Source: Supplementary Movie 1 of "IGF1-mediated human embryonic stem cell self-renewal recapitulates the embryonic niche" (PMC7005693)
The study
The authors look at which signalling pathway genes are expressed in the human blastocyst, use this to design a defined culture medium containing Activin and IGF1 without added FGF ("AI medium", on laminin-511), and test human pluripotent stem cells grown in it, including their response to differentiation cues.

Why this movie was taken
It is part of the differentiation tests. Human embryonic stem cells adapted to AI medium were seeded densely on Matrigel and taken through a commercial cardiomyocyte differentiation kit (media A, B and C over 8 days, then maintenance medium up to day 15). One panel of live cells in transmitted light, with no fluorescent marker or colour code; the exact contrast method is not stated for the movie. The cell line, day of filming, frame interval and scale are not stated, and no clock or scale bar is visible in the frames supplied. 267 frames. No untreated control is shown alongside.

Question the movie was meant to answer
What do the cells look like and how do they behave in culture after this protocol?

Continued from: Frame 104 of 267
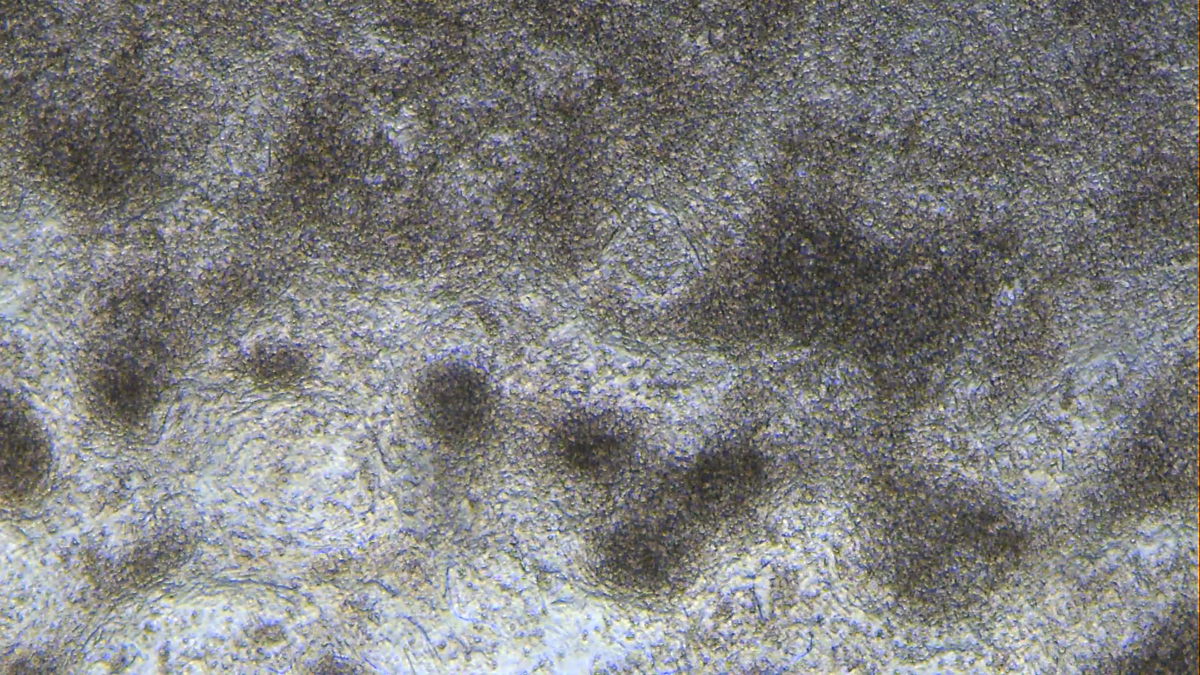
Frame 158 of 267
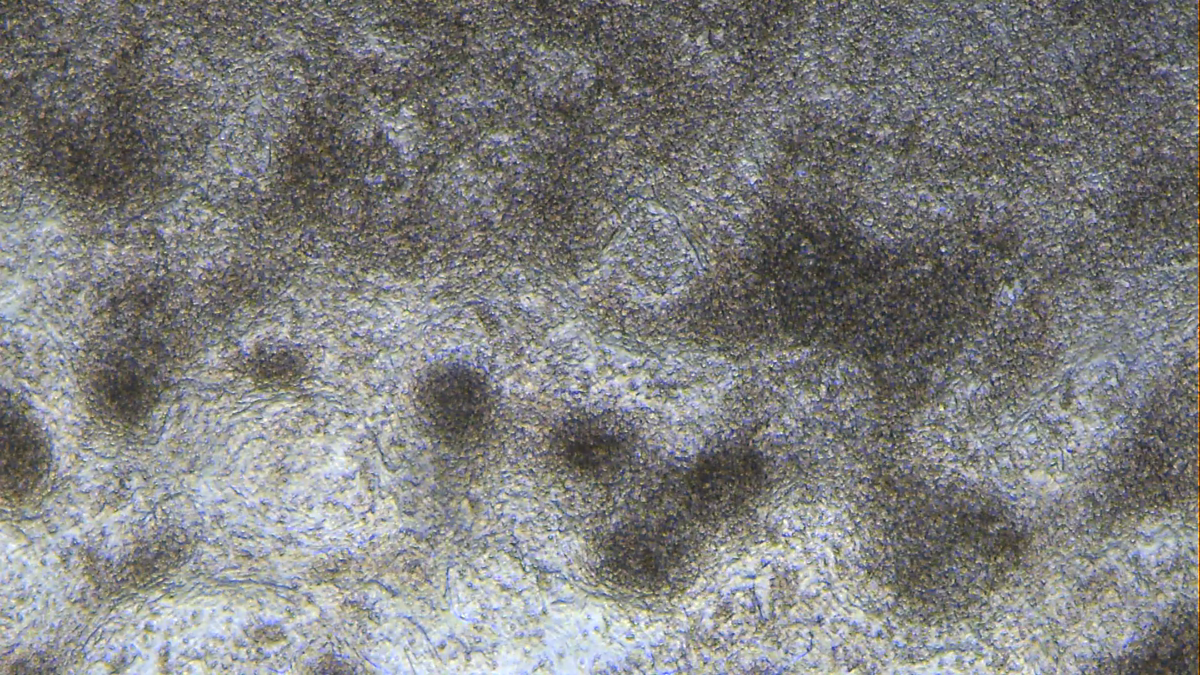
The tissue completes two more beats and is back at rest at frame 158. The fifth starts at about frame 109 and peaks near 117, and the sixth starts at about 135 and peaks near 143, each followed by full relaxation. The interval of just under 26 frames is unchanged, and the peak displacement matches the earlier beats to within a few percent. The softer-crisper-softer change around the elongated mound and the V-shaped fold includes this real cycle of movement.

Such regular timing points to one dominant pacemaker region, or to several that are well enough coupled to fire together. Independent pacemakers in separate mounds would be expected to drift apart, yet the elongated, small, round and chain mounds keep the same order on every beat. Coordination therefore spans most of the field, and gap junctions are the probable route. The stable strength suggests neither fatigue nor rundown over the interval.

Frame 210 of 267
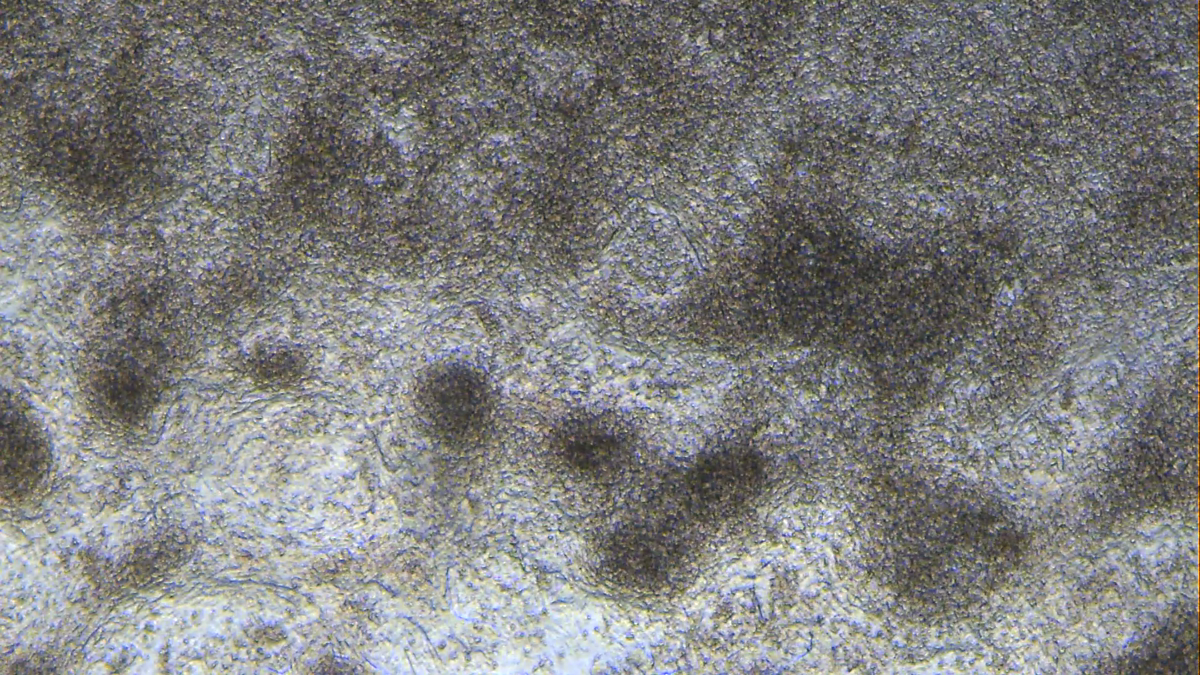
The tissue beats twice more, with contractions starting at about frames 161 and 186 and peaking near 169 and 195, and it lies at rest again at frame 210. Because the interval begins and ends in the resting phase, the mounds and folds occupy nearly the same places at both ends despite two full cycles between them.

Shortening again takes about five frames and relaxation about nine, so relaxation is clearly the slower phase. The mounds move together in time but not in the same direction: each local patch draws tissue toward its own centre. Parts of the mound chain, and tissue in the dense upper area, are first nudged the opposite way at the start of each beat before they contract. They are probably stretched by neighbours that start a frame or two earlier. This indicates a network of several contracting patches, mechanically joined and electrically synchronised, instead of one muscle pulling passive tissue.

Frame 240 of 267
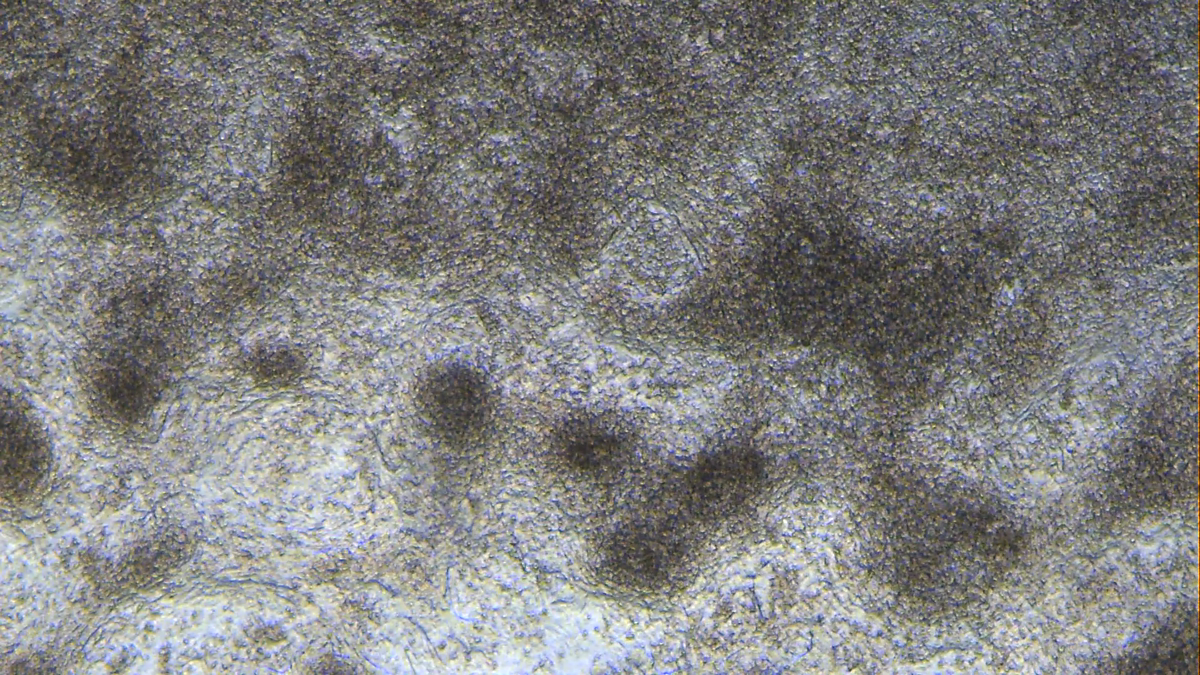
The tissue completes a ninth beat, from about frame 212 with its peak near 220, and begins a tenth at about frame 238. At frame 240 it is shortening rapidly and has reached a little over half of full contraction: tissue beside the elongated mound is moving inward, and the ridge between it and the small mound is being pulled up with it.

The pace and extent have still not changed, so the cells continue to cycle calcium and produce force at a steady level. The resting positions also show almost no shift from one beat to the next, which means that the matrix and passive cells restore the tissue fully. About two thirds of the field moves measurably, but the pale sheet below the small mound does not. It is probably thin non-muscle tissue held firmly to the dish, or too weakly linked to the contracting mounds to be pulled.

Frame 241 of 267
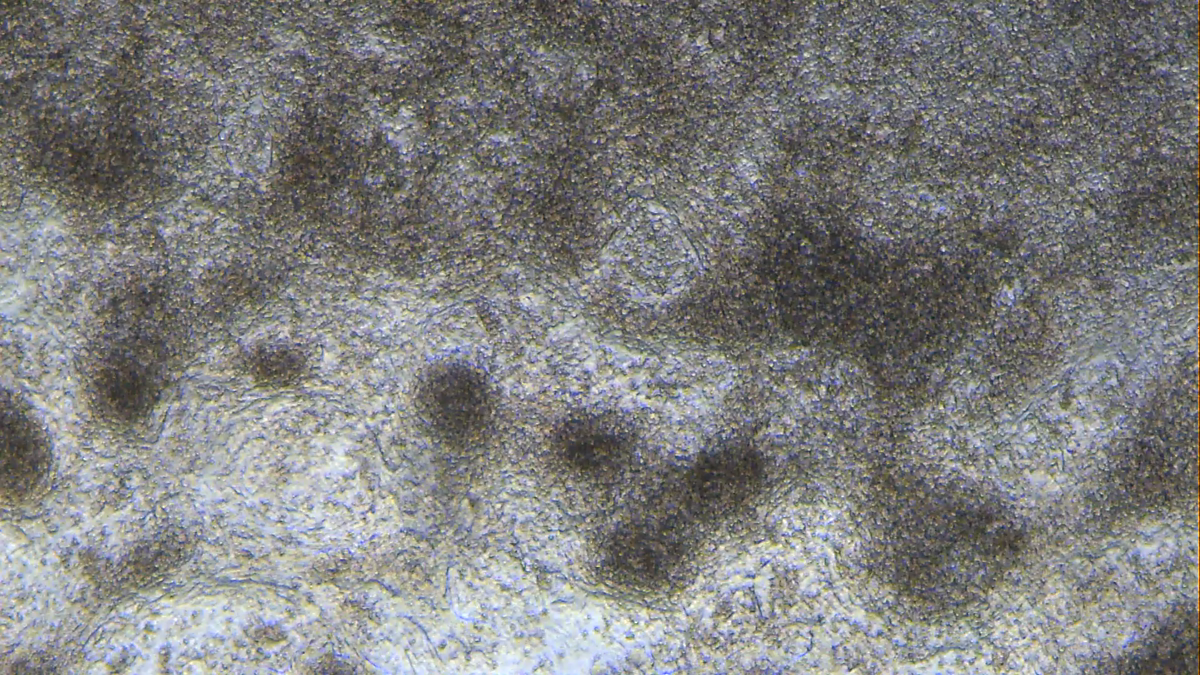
The tissue is caught in the steep part of its tenth contraction. In one frame step the moving areas go from about 56% to 74% of full shortening, with the tissue beside the elongated mound drawn further inward and the tissue between it and the small mound shifting further along. The pale sheet under the small mound stays in place. A field-wide sharpening of texture falls on the same step, as it did between frames 60 and 61. It is an image refresh coinciding with a beat, so it neither causes nor rules out the movement.

This is the phase in which calcium-activated cross-bridges are probably pulling hardest against the matrix. The step is similar in size to the one at the same phase of the third beat, as expected if the same cells are activated in the same order each time.

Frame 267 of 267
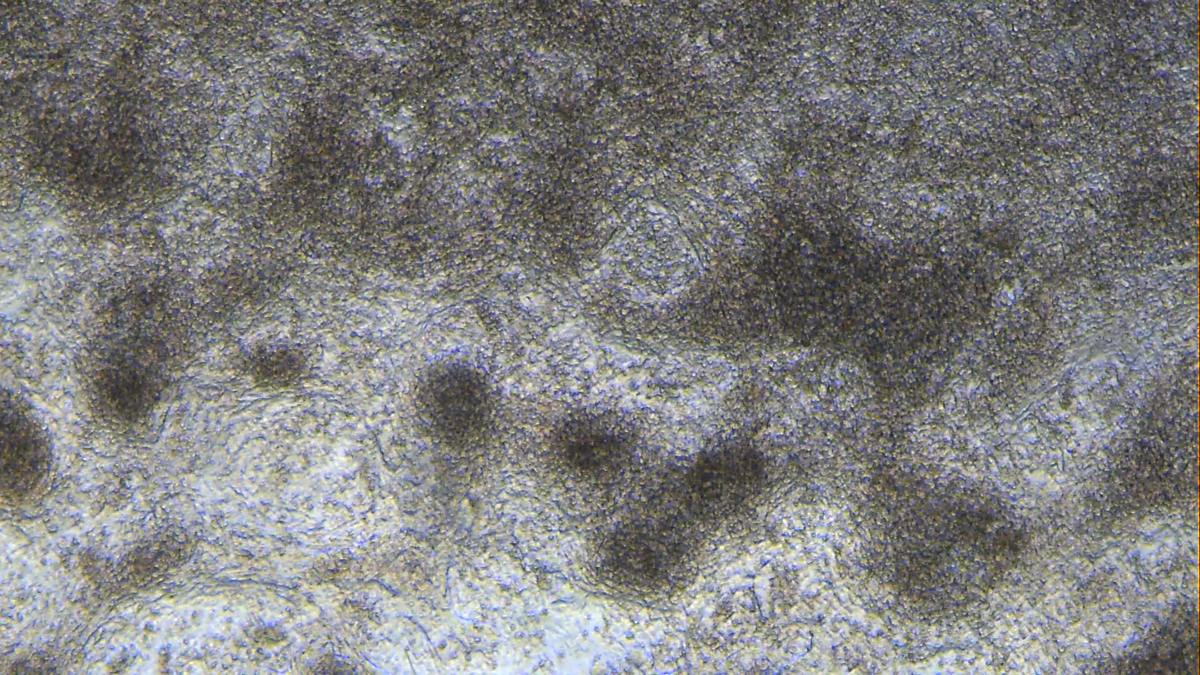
The tissue ends as it has behaved throughout, beating. The tenth contraction peaks near frame 246 and relaxes by about 260, and an eleventh starts at about 264, leaving the tissue roughly three quarters contracted in the last frame.

Across the movie, eleven onsets are spaced 25.8 frames apart with almost no variation, and the ten completed peaks agree to within a few percent. The tissue shows no net compaction, tearing or drift. The regular, spontaneous, coordinated contraction of most of the field, with fast shortening and slower relaxation, is strong functional evidence that the protocol produced working heart muscle. It is much stronger than appearance alone, because the mounds by themselves could be any dense cells.

The movement does not show what fraction of cells are cardiomyocytes, whether they are atrial, ventricular or nodal, or how mature they are. Sarcomere markers such as cardiac troponin T, calcium imaging and a known frame interval would answer those points.

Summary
The culture is a cohesive, spontaneously beating tissue. Dense mounds that block light are joined by thinner sheets, and most of the field contracts and relaxes eleven times, starting at about frame 6 and then every 25.8 frames, with the last beat cut off at frame 267. On each beat tissue is drawn toward several mounds, whose areas shrink by roughly 2–4%, while strips between them stretch and some pale sheets stay still. Shortening takes about five frames and relaxation about nine. In heart muscle this asymmetry arises because calcium is released suddenly and removed more slowly, with elastic recoil restoring length. Nothing in this movie reports calcium.

The beat is easily missed by eye, because the largest displacement is only about 3% of the elongated mound's width. It is not an imaging effect: the image refreshes every 15 frames, a different period, and the pale sheet below the small mound does not move with the others.

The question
The movie answers it. The cells form a dense, uneven, intact tissue, and they behave as rhythmically contracting muscle. After a cardiac protocol, regular, spontaneous and coordinated beating makes cardiomyocytes by far the best explanation, and the authors' own caption calls them beating cardiomyocytes. My confidence is high for beating and coordination, and fairly high for cardiac identity, which lacks a marker. If playback is real time at 25–30 frames per second, the rate would be about 58–70 beats per minute, within or at the top of the 40–70 reported for engineered tissue made from human embryonic stem cells (PMC3197640); the frame interval is not stated. The result shows that cells previously grown in AI medium can yield working muscle. Without a control, it does not show that they do so better or worse than cells from another medium, nor how efficiently.

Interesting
First, the mounds are synchronised but not simultaneous. The elongated mound, its small neighbour and the mound below the large dense mass reach half contraction about two frames after onset, while the edge and round mounds take about four and relax later. Slow conduction through weak coupling is one explanation, and slack mechanical links or regional differences in calcium handling are others. In other cardiomyocyte sheets the order of contraction need not follow the order of excitation (PMC7511828). Calcium or voltage imaging of the whole field, with connexin 43 staining, would separate these. My confidence is high in the delay and low in its cause.

Second, contracting mounds, stretched strips and still sheets coexist. Muscle may be concentrated in and around the mounds, with stromal cells between them, but thin muscle held tightly to the dish could also look still. The large dense mass jerks briefly at each onset and then slips back, so density alone does not predict sustained shortening. Staining for troponin T, vimentin and OCT4, matched to a motion map, would test this.

Third, several faint, out-of-focus shadows drift the same way across the field at different steady speeds, the fastest covering nearly half the elongated mound's width per beat. They pass over beating and still areas alike, so they are probably shed cells or debris carried in the medium. A beat every 26 frames makes a long frame interval, and hence cell migration, unlikely. Refocusing above the tissue would confirm it.

